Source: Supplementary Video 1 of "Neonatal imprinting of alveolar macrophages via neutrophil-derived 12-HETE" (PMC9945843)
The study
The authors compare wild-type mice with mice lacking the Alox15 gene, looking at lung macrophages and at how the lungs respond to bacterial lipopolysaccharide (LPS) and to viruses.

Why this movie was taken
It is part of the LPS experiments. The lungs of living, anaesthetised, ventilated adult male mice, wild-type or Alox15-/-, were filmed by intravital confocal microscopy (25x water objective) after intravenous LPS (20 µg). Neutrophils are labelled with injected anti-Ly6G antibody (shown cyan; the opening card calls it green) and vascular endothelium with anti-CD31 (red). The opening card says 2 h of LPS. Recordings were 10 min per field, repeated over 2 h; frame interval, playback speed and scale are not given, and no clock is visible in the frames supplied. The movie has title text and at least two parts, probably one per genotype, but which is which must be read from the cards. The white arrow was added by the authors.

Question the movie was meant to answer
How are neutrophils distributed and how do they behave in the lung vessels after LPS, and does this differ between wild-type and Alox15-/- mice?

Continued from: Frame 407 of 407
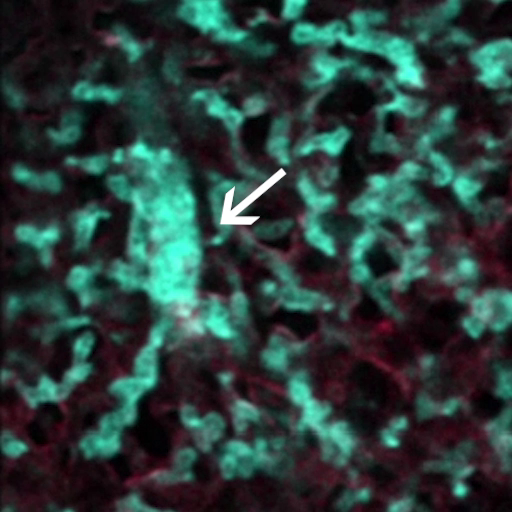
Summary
The LPS-treated lung holds neutrophils in its vessels as a dense population that turns over, with cells adhering, bending into capillaries, probably crawling, and leaving. Both lungs are already crowded at clock 0:00 (frame 119). In the knockout, a branching neutrophil strand erodes, refills between 6:30 and 6:40 and again from 8:50 (frames 167 and 183), then loses its side arm by 12:00; a second cluster grows by 20:00. In the wild-type lung, bright neutrophils form a short-lived curved chain around 9:00-10:40 (frames 184-196), and a dense cluster lodges between 18:40 and 18:50, nearly doubling by 20:00 (frames 253-263).

Frames 264-407 replay the knockout's main aggregate, magnified, from 0:00 to 19:50 in ten-second steps. It loosens and rearranges repeatedly but refills abruptly only twice (frames 312 and 328), while its foothold beside the pale Ly6G/CD31 overlap persists. Integrin adhesion and actin-driven shape change probably sustain this retention, with blood flow delivering and removing cells. No clear entry into airspaces was seen.

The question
Partly. After LPS, neutrophils fill alveolar-wall capillaries in both genotypes, and many change shape or place within seconds to minutes (frames 119-263). Compact and elongated cells occur in similar proportions in both. The knockout field has a large, vessel-like aggregate from the start that lasts throughout; the wild-type field forms a brief chain and then a late cluster. The visible difference is therefore in cluster size, timing and persistence, not presence or absence. Bright Ly6G signal covers more of the knockout field (about 11% falling to 8%, against a steady 6%), but labelling, depth and display may differ.

The magnified view shows that an aggregate can endure while its cells exchange, but it has no wild-type counterpart. One field per genotype, chosen by the authors and possibly at different depths or vessel sizes, cannot establish an ALOX15 effect. In another model, 24 h after inhaled LPS, Alox15-/- mice held fewer intravascular neutrophils [PMC3682261], so the direction may depend on route and time. Cells were not counted individually and speeds were not measured.

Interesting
First, neutrophils fill the upper column within ten seconds (frame 312), as an arch of cells appears beside another airspace and cells on the column's other side barely move. Crawling at about 10 µm per minute, reported in control mouse lung [PMC11615809], is far too slow. The wild-type cluster also arrives within ten seconds (frame 254). Blood flow may deliver batches that lodge against residents in either genotype. Moderately sure; labelled plasma or beads with fast line scans would show flow, and photoconverted residents would separate old cells from new.

Second, the pale Ly6G/CD31 overlap stays at the aggregate's base (frames 264, 352, 407), although neutrophils sometimes cover it. It could be a vessel branch point that catches cells, adherent platelets, or neutrophils' own CD31, since leukocytes carry it too [PMC5507171]. I am confident that it persists, but not of its identity. Anti-CD41 labelling, depth stacks and platelet depletion could separate these.

Third, near the end a thin neutrophil bridge lets go of the column and its end rounds into a bead still joined to the neighbouring cell (frames 402-407). A thread between neutrophils also breaks earlier (frames 354-361). Neutrophils may leave the aggregate by stretching and releasing a trailing tail. Low to moderate confidence, because thin parts can leave focus. Fast volumetric imaging with a membrane reporter, with and without integrin blockade, would test it.

